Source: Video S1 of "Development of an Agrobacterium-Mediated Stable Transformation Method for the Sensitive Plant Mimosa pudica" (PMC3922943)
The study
The authors use Agrobacterium to introduce foreign DNA into cotyledonary node explants of Mimosa pudica, regenerate whole plants from them, and examine the plants and their self-pollinated progeny.

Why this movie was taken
It is part of the examination of the behaviour of transgenic plants. It shows one living 10-day-old T1 seedling, homozygous for a T-DNA carrying an intron-containing sGFP reporter gene driven by the 35S promoter. Green is GFP fluorescence; red is chloroplast autofluorescence. It was filmed as a single view with an SZX16 fluorescence dissecting microscope, a GFP long-pass filter and a DP71 digital camera. The text links the movie to touch as the stimulus, but does not say when, where or with what the plant was touched. The frames have no labels, clock or scale bar, and the frame interval and playback speed are not given. No non-transformed plant is shown alongside.

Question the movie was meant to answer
How, if at all, does a seedling carrying the transgene respond to touch?

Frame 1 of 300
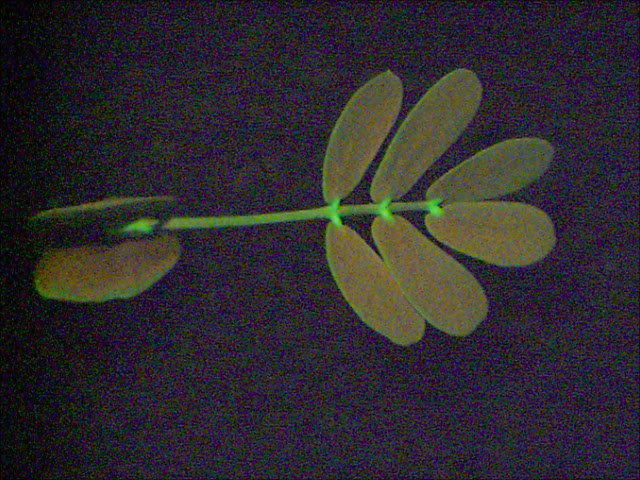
This young Mimosa pudica is at rest, with the motor organs of its first leaf holding the leaflets open. The two cotyledons flank the shoot apex, one seen face-on and the other nearly edge-on. From there a petiole and rachis carry three pairs of leaflets, each attached through a small hinge, the tertiary pulvinus. All six blades lie spread and separate, as expected when motor cells on both sides of each pulvinus are turgid.

From other work, touch triggers calcium and electrical signals. Motor cells on the upper side of a leaflet pulvinus then lose potassium, chloride and water and go slack, so the leaflet swings upward against its partner; reuptake of ions reopens it more slowly. The movie asks whether that chain still works in a plant carrying the transgene.

The GFP signal is strongest at the pulvini and shoot apex, weaker along the rachis, and mixed with chlorophyll autofluorescence in the blades. Because 35S is broadly active, this pattern need not mean pulvinus-specific expression; small cells with dense cytoplasm and less chlorophyll probably make those sites stand out. GFP here marks transgene expression, not calcium or voltage, so the response must be read from movement. No stimulus is visible yet.

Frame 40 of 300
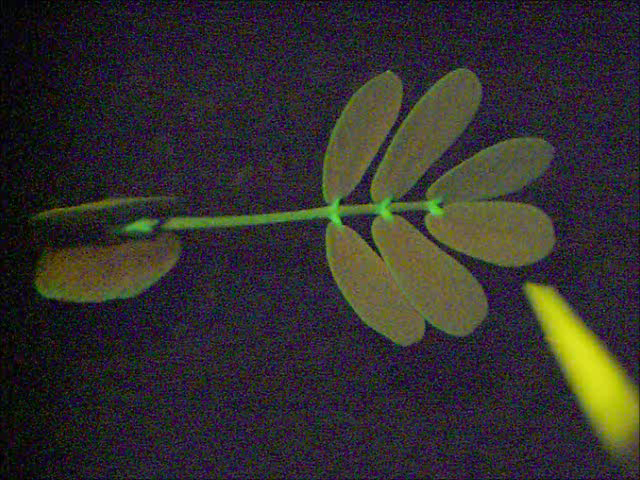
The motor cells are still holding turgor. All six leaflets keep their resting angles and the petiole and rachis have not shifted, even though a tapered probe, probably a plastic pipette tip, has now entered. The probe's brightness is its own fluorescence or scattered light, not GFP. It is approaching one terminal leaflet, on the same side as the face-on cotyledon, and a gap still separates tip from blade in this view.

This steady stretch is a useful baseline: the leaflets do not fold spontaneously, and neither the excitation light nor the nearby probe has visibly triggered them. Movement soon after contact would therefore point to a mechanical trigger. The most likely reading is that no mechanosensitive cell has yet been deformed enough to fire an electrical signal, so the pulvinar cells have kept their potassium, chloride and water. Stillness here says nothing yet about whether the transgenic plant can respond.

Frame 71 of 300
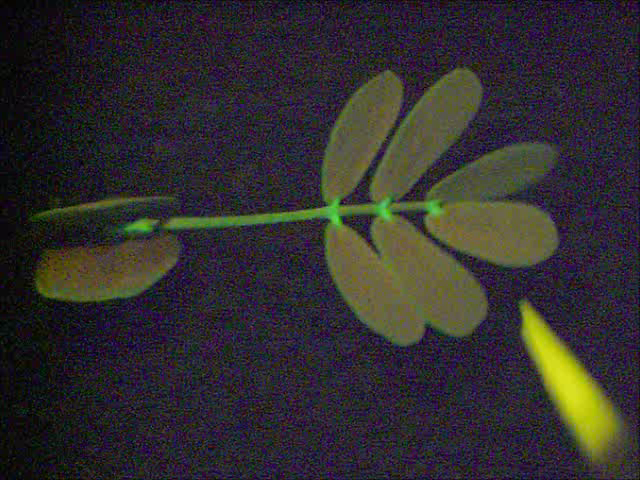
The touched terminal leaflet has now been mechanically stimulated, but its pulvinus has not yet folded it. The probe met the blade's outer margin near the tip and pressed on. The blade tilted and foreshortened, and the rachis with its leaflets shifted slightly, so the load probably reached the pulvinus as well as the blade. As the probe withdrew, the leaflet returned to almost its full outline. That quick recovery marks the deflection as passive and elastic: active folding should continue after release and reopen much more slowly.

The motor cells therefore still hold most of their turgor. Mechanosensitive channels may already have opened and started calcium and electrical signals, with water loss from the motor cells lagging behind, but GFP cannot show this. The untouched terminal partner looks slightly narrower, with its tip shifted a little; this could be early pulvinar movement or recoil of the released leaf. The frames that follow should separate a delayed response from none.

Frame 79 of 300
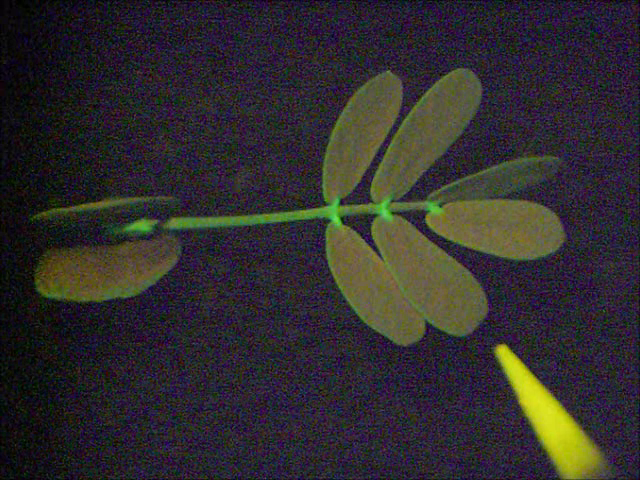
The terminal pair is now actively folding, so the touch has engaged the motor machinery of this transgenic seedling. With the probe clear of the plant, the untouched terminal leaflet keeps narrowing and swinging toward the rachis axis. The touched leaflet also narrows slightly as its tip moves forward, consistent with the pair rising and turning toward the leaf tip. Movement that progresses after release is hard to explain as elastic recoil, so the partner's earlier slight narrowing was probably the start of this response.

Upper-side motor cells in both terminal pulvini are probably losing ions and water, letting the turgid opposite side lift the blades. Excitation may have crossed between the adjacent pulvini, but the push also shook the rachis and could have triggered both directly. The partner looks further along, although its initial tilt may exaggerate that. The middle and basal pairs and the petiole hold position, so the visible response is still local.

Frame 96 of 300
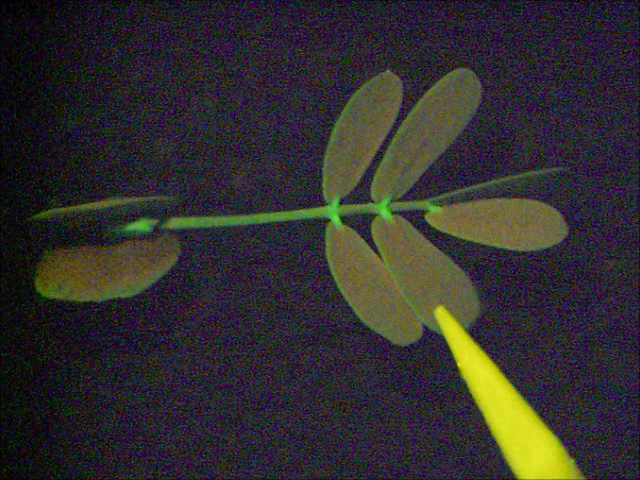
The terminal pulvini keep folding their leaflets without further contact, strengthening the case for an active, turgor-driven response. The untouched partner has turned almost edge-on, while the touched leaflet has narrowed modestly and its tip has moved slightly farther forward. Upper-side motor cells are probably still losing ions and water. The partner seems well ahead, but a blade that starts nearly flat loses little apparent width as it first rises, so this view exaggerates the difference.

Meanwhile, a second stimulus has begun. The probe reaches the middle leaflet on the touched side and advances over its outer blade. By the end, that leaflet's tip is displaced and blurred, and the neighbouring basal tip shifts slightly. This is probably passive bending under load. The opposite middle leaflet stays open, so terminal excitation had not visibly recruited this pair before contact; folding here from now on could reflect the new touch, a delayed signal from the terminal pair, or both.

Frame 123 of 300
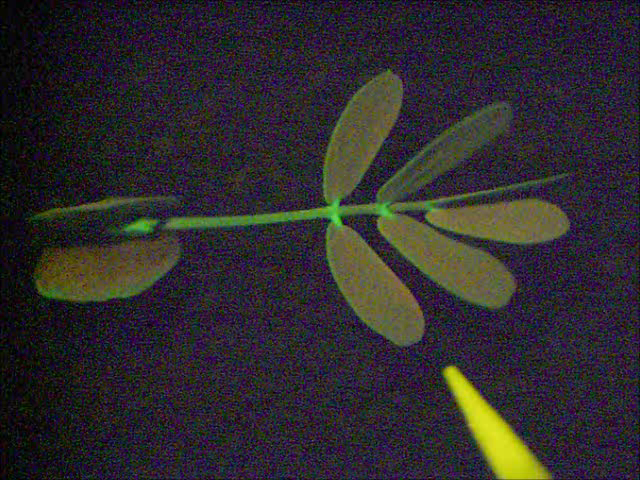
The middle pulvini have now fired: after the probe lets go, both middle leaflets swing toward the leaf tip. The touched blade moves well past its pre-touch angle, and its untouched partner narrows sharply as it turns edge-on. Elastic recoil would only restore the old posture, so upper-side motor cells are probably losing ions and water here too.

Earlier, under load, the middle and basal leaflets opposite the probe both narrowed, then widened again at release. That was probably passive rolling of the rachis. The basal pair then stays open near its original angle, showing that shaking the leaf did not visibly trigger every pulvinus.

Folding so soon after this touch favors local excitation crossing between the paired pulvini, although direct strain on the partner or a delayed signal from the terminal pair remains possible. The terminal pair continues closing slowly: the partner is now nearly a line beside the rachis, and the touched leaflet is somewhat narrower. The petiole shows no lasting drop.

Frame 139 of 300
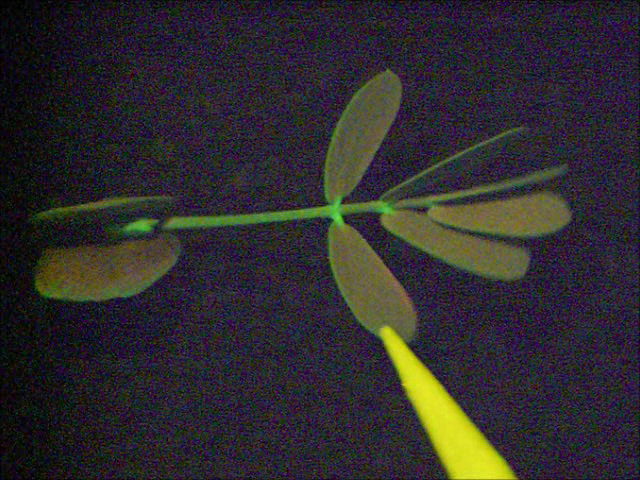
The middle pair is still folding under its own power. With the probe off the plant, the touched middle leaflet keeps narrowing and swinging toward the leaf tip, while its partner steadily closes to a thin profile. This smooth, continued movement fits upper-side motor cells still losing ions and water after the stimulus has ended.

The basal pair held its open posture until the probe reached the basal leaflet on the same side, so two earlier touches had not visibly recruited it. The pressed blade's tip is now displaced and blurred, which is probably passive bending, with any pulvinar response still to come.

That load also seems to roll the rachis. As it builds, the middle partner abruptly thins to a line, while the terminal partner looks slightly wider. The widening is therefore probably a change in viewing angle rather than turgor recovery and reopening, and part of the middle partner's last narrowing may be passive too.

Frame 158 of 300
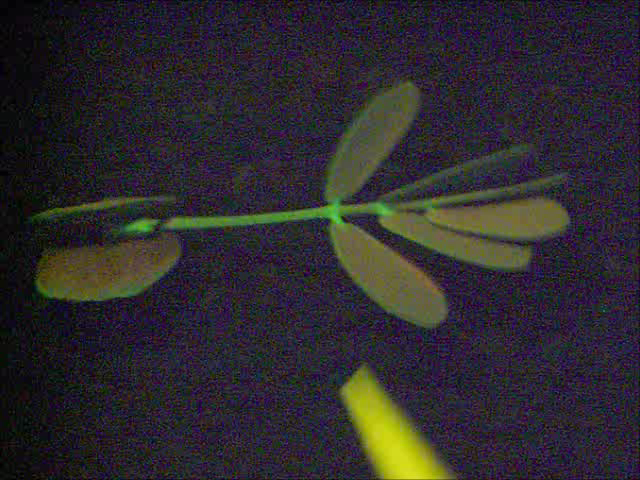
The basal pair has now taken its own touch, and its pulvini have begun to fold it. While the probe pushes the basal blade back, the blade foreshortens and its partner tilts with the leaf, probably from passive loading. On release the whole leaf jolts. Neither basal leaflet then settles at its old angle: by the end the touched blade is already about 15 degrees past its pre-touch posture and the partner about 9 degrees, both toward the leaf tip and both still moving. Elastic recoil should only restore the old posture, so upper-side motor cells in both pulvini are probably losing ions and water. Both blades remain broad, so this is an early stage, and an overshoot from the jolt could still contribute a little.

The terminal partner widens under load and thins again on release, supporting rachis rolling rather than reopening. The middle partner reappears as a narrow blade, so its abrupt thinning was largely passive too. Yet the middle pair now sits closer to the rachis, consistent with continued folding. The petiole shows no lasting drop.

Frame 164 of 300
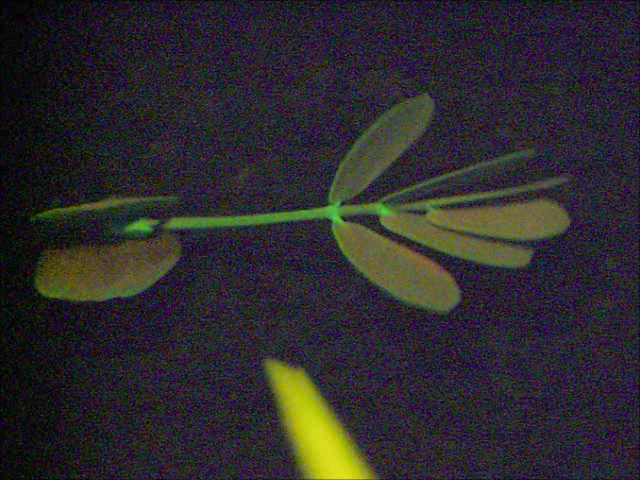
The basal pulvini keep driving their own leaflets shut, which removes the remaining doubt about recoil from the jolt. With the probe clear of the plant, the touched basal blade and its untouched partner both swing steadily toward the leaf tip and narrow. The rachis, petiole and terminal pair hold almost still. Recoil would fade and rachis rolling should tilt the two blades in opposite senses, so this matched closure points to upper-side motor cells in both pulvini losing ions and water. The partner's response again suggests that excitation crossed between the paired pulvini, although the push may have strained both.

The middle partner narrows further, to a bright margin with a dim sliver of blade beside it, consistent with continued folding.

Each pair has now folded after its own touch, so any signal travelling along the rachis was too weak or slow to close the next pair visibly beforehand. That restraint is notable, because in other work a touch at the tip of a pinna sends a calcium signal and action potential along its axis that fold successive leaflets, although touch responses stay within the touched pinna, whereas wound signals reach other parts of the plant [PMC9663552].

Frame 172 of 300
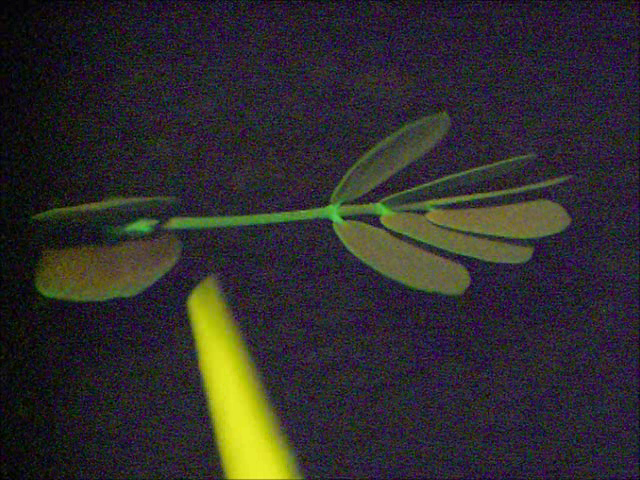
The basal motor cells are still driving closure with nothing touching the plant. Both basal leaflets narrow and swing steadily toward the leaf tip, at similar rates, over a nearly motionless rachis. This smooth, paired movement extends the earlier evidence for active folding and suggests that ion and water loss from the upper-side cells is still under way in both pulvini.

The middle partner also creeps closer to the rachis. It keeps a bright margin with a dim, narrow face on the rachis side of it, no wider than before, so its pulvinus shows neither turgor recovery nor a clear passage beyond edge-on. The touched middle leaflet still narrows slightly, while the terminal pair barely changes and may be near the end of its response.

The petiole remains steady, with no sign that leaflet excitation has triggered the primary pulvinus at its base. The probe now approaches the gap between petiole and face-on cotyledon, but has not visibly made contact.

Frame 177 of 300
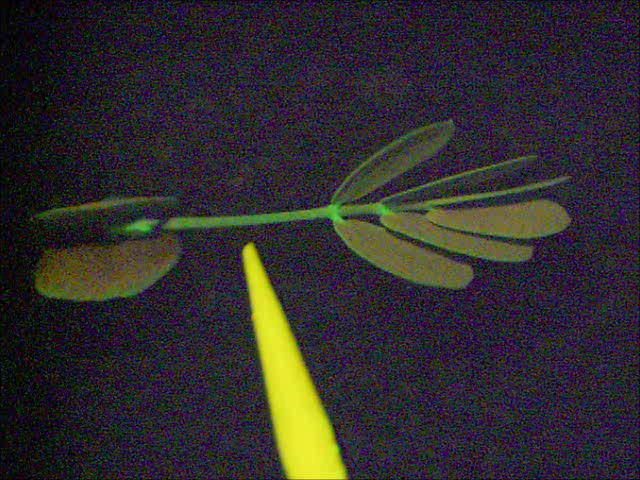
The basal motor cells are still closing their pair without any new contact. Both basal blades narrow a little more, and their tips swing by similar small amounts toward the leaf tip, while the hinge points and rachis stay in place. Upper-side motor cells in both pulvini are therefore probably still losing ions and water, several frames after release. The middle pair creeps only slightly closer to the rachis and the terminal pair hardly moves, so their pulvini are probably near a new turgor balance. None has visibly begun to reopen, as expected if ion reuptake is slower than loss.

The probe has moved along the petiole to about its midpoint and come into sharp focus, probably because it now lies nearer the leaf's plane, but a gap remains. The petiole keeps its position through all this leaflet folding, so the primary pulvinus shows no visible response. That gives a clean baseline should the petiole be touched next.

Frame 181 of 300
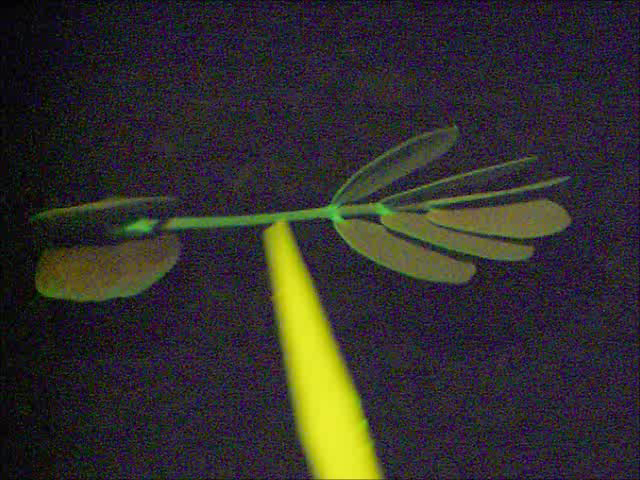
The basal motor cells are still folding their pair as the stimulus moves to a new tissue, the petiole. Both basal tips swing a little farther toward the leaf tip, by similar small amounts and without a jolt, while their hinge points stay put. This extends the drift seen before the probe reached the petiole, so it is probably continuing water loss after the basal touch rather than a reply to the new one. The touched middle leaflet creeps slightly in the same direction; the terminal pair holds.

The probe tip now meets the petiole's edge in this view, nearer the leaflets than the shoot apex. The petiole neither bends nor shifts, and the tip looks softer, perhaps because it lies at a different depth, so firm contact is not certain. The primary pulvinus shows no response yet. If excitation does start in the petiole, it would still have to travel to that pulvinus before its motor cells could lose turgor and lower the leaf.

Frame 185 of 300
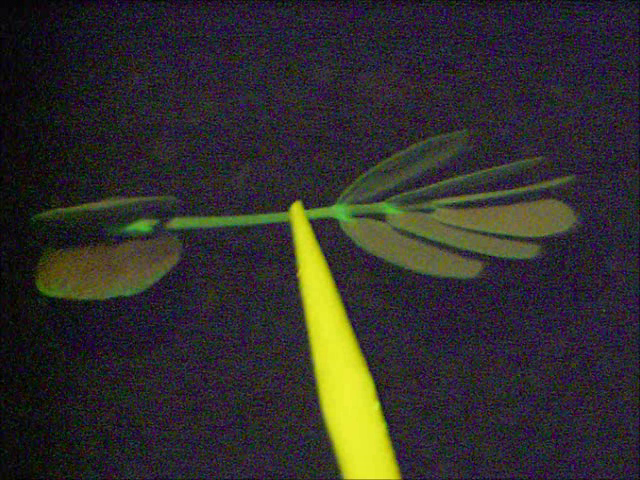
The petiole is now being loaded directly. The probe crosses it and slides toward the leaflets, and most of the displacement comes late: petiole end, rachis and all three leaflet pairs move together, slightly farther from the shoot apex. Because the shift coincides with contact, it is most likely passive dragging or pressing. A petiole that sloped toward the viewer would also look longer if lowered, so this view cannot exclude early bending at the primary pulvinus. Continued lowering after release would point to motor cells losing turgor there.

Relative to their shifted hinges, both basal leaflets still swing a little farther toward the leaf tip, continuing their earlier drift. Their pulvini are therefore probably still losing ions and water. The middle partner shows a broader face, which fits tilting of the loaded leaf better than reopening, since the change comes with the load and the blade's angle to the rachis barely changes. No leaflet pair visibly speeds up, so the petiole stimulus has not produced an obvious new response yet.

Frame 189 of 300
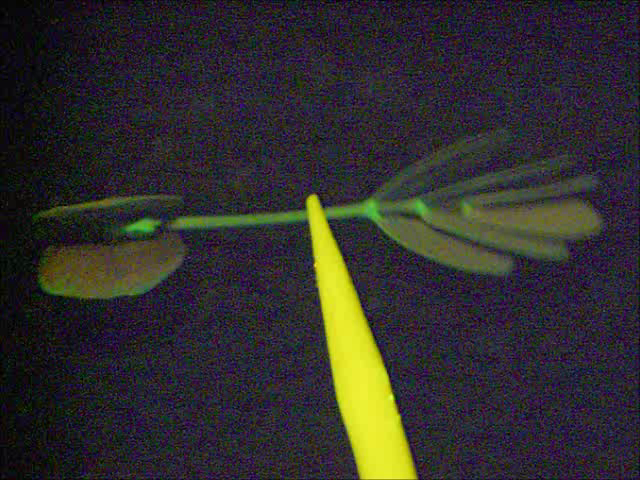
The primary pulvinus at the petiole base may now be lowering the leaf, although the probe still overlaps the petiole. All three leaflet pairs move together away from the shoot apex. The petiole looks about one-seventh longer, far too fast for growth, so it is probably swinging in depth. Blurring of the leaflets while the cotyledons stay sharp supports this.

The leaf end travels about one and a half times as far as the probe, which weakens my earlier reading of simple dragging. Downward pressing could still produce this shift, because a lever's end moves farther than its loaded point, and the face-on cotyledon is drawn slightly toward the leaf, a sign that the load reaches the stem. If the response is active, the sign is opposite to the leaflets: motor cells on the lower side of the primary pulvinus would lose ions and water. Movement after release would decide it.

The shoot apex shifts only slightly. The leaflets stay folded, and the untouched basal leaflet swings forward relative to its hinge, through continued folding or the changed viewing angle.

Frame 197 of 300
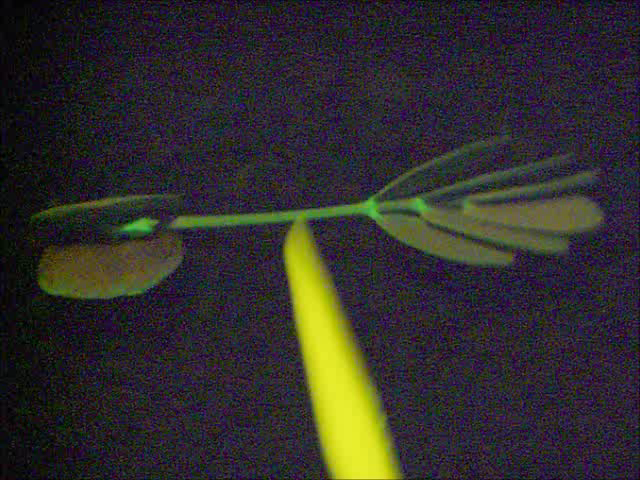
The leaf largely keeps its lowered-looking posture as the probe comes away, which favours active bending at the primary pulvinus over simple pressing. While the probe still lies across the petiole, the petiole's far end first moves a little farther from the shoot apex and all three leaflet pairs swing sideways. As the load eases they return, and the petiole end and shoot apex recoil slightly, a passive, reversible part of the displacement. That recoil is only about one-sixth of what the petiole end had gained. At the end the tip slides back to the petiole's edge, yet most of the extra apparent length remains. Lower-side motor cells of the pulvinus have probably lost ions and water, leaving it bent. The tip may still be touching, and no further lowering is seen, so this is not yet decisive. The leaflets also look sharper at the same petiole length, so their earlier blur was weaker evidence for movement in depth than I suggested.

The basal leaflet tips draw slightly closer together, consistent with continued folding, although a small roll of the leaf could contribute. No pair has reopened.

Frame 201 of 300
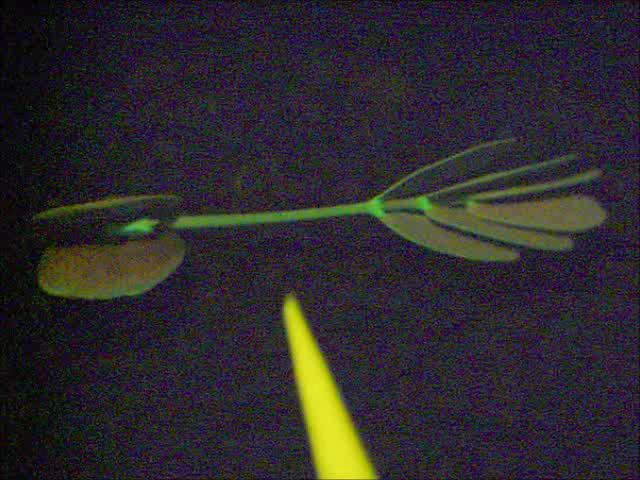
The primary pulvinus now appears to be lowering the leaf by itself. Once the probe is clear of the petiole, the leaf does not spring back. Instead, the petiole's far end moves farther from the shoot apex again, regaining most of what it lost in the brief recoil, and the leaflet pairs travel with it. The cotyledons and shoot apex hold nearly still, so whole-plant drift does not explain the movement. Elastic recoil should reverse the displacement, so the continued movement favours active bending: lower-side motor cells losing ions and water while the turgid upper side pushes the petiole down. From above, a drop is seen only as apparent petiole lengthening, so its angle cannot be measured.

The basal tips draw visibly closer from both sides, and the middle pair does so slightly. This symmetry argues against a simple roll and fits continued leaflet folding, although a change in rachis tilt could contribute. It cannot be separated from a possible added signal from the petiole. The terminal pair barely changes, and none reopens.

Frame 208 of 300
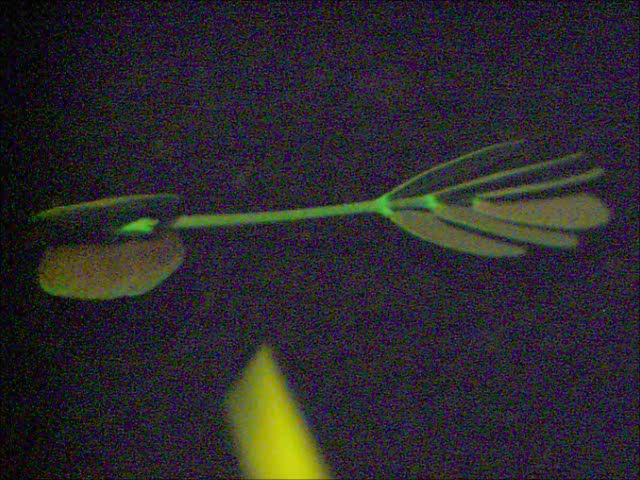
The primary pulvinus is still lowering the leaf with nothing touching it, which makes an active petiole response much more convincing. As the probe withdraws, the petiole's far end moves gradually farther from the shoot apex, while the petiole base and face-on cotyledon stay in place, so whole-plant drift again cannot explain this movement. The shift also shrinks along the leaf, with the basal hinges moving most and the terminal tips least. That fits rotation in depth: the petiole probably comes closer to lying across the view and looks longer, while the rachis tips away and shortens slightly. Viscoelastic relaxation after a push should carry the leaf back toward its start, not onward; sagging of a strained base under the leaf's weight is a weaker alternative. Lower-side motor cells are probably still losing ions and water, so the pulvinus keeps bending.

The basal tips draw slightly closer, through late folding or the changing tilt. The middle and terminal pairs keep nearly the same spread, and none reopens.

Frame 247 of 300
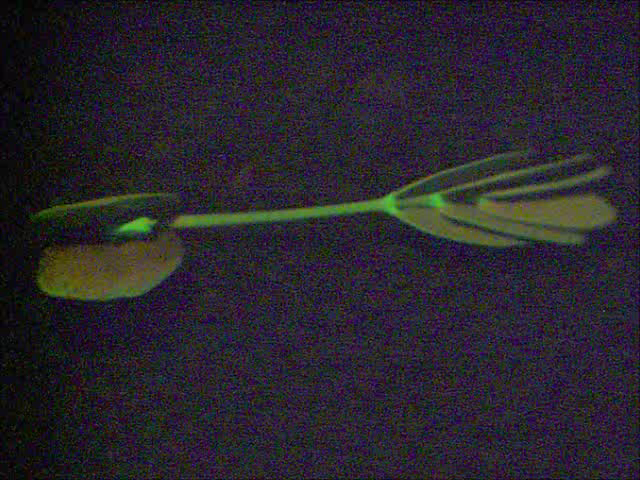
The primary pulvinus is finishing its bend while the basal leaflet pulvini keep closing, all with the probe gone from view. The petiole's far end moves a little farther from the shoot apex, mostly early, then nearly stops while the cotyledons stay put. This decelerating movement fits lower-side motor cells approaching a new turgor balance, though some sagging of a strained base cannot be excluded. The hinges and terminal tips now shift by similar amounts, so the uneven shift seen earlier, which suggested the rachis tipping away, does not continue.

That helps with the basal pair. Its tips draw together steadily from both sides, while the middle pair's spread and the rachis length barely change. A tilt should have affected both pairs, so this is probably genuine late folding, with upper-side motor cells still losing ions and water. It continues the earlier drift without a burst, so a contribution from the petiole stimulus remains unproven.

No pulvinus visibly recovers: no pair reopens and the petiole does not rise, as expected if ion reuptake is slow.

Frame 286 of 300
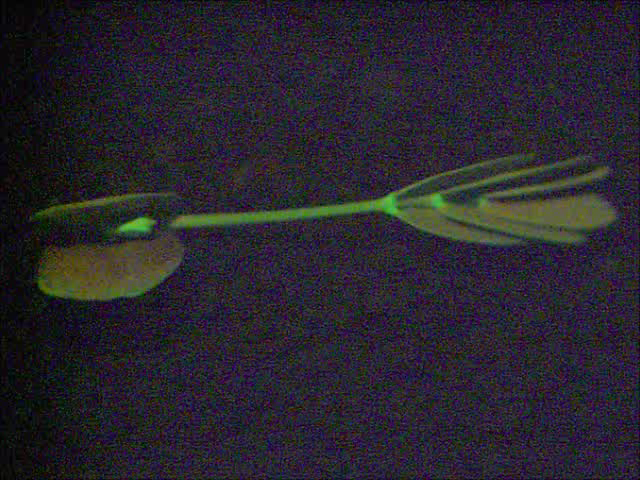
The leaf's motor organs have nearly reached a new, folded balance. The petiole and its far end hold still, so the primary pulvinus has stopped bending. It keeps the posture reached after the petiole touch rather than springing back, which fits a lasting turgor difference across it.

Only slow residual closure remains, mainly in the basal pair. Both basal leaflets creep toward the rachis axis from opposite sides, the untouched one about twice as far as the touched one; the untouched middle leaflet moves slightly too, and the terminal pair barely at all. Movement inward from both sides fits a little ion and water loss continuing in the upper-side motor cells of both basal pulvini, although a slight roll of the leaf could account for the difference between them.

No leaflet reopens and the petiole does not rise, so ion reuptake has not yet produced visible recovery. Touch-driven folding clearly works in this GFP-expressing seedling, with good but less direct evidence for petiole bending. Without a non-transformed plant alongside, the movie cannot show whether speed or sensitivity is normal.

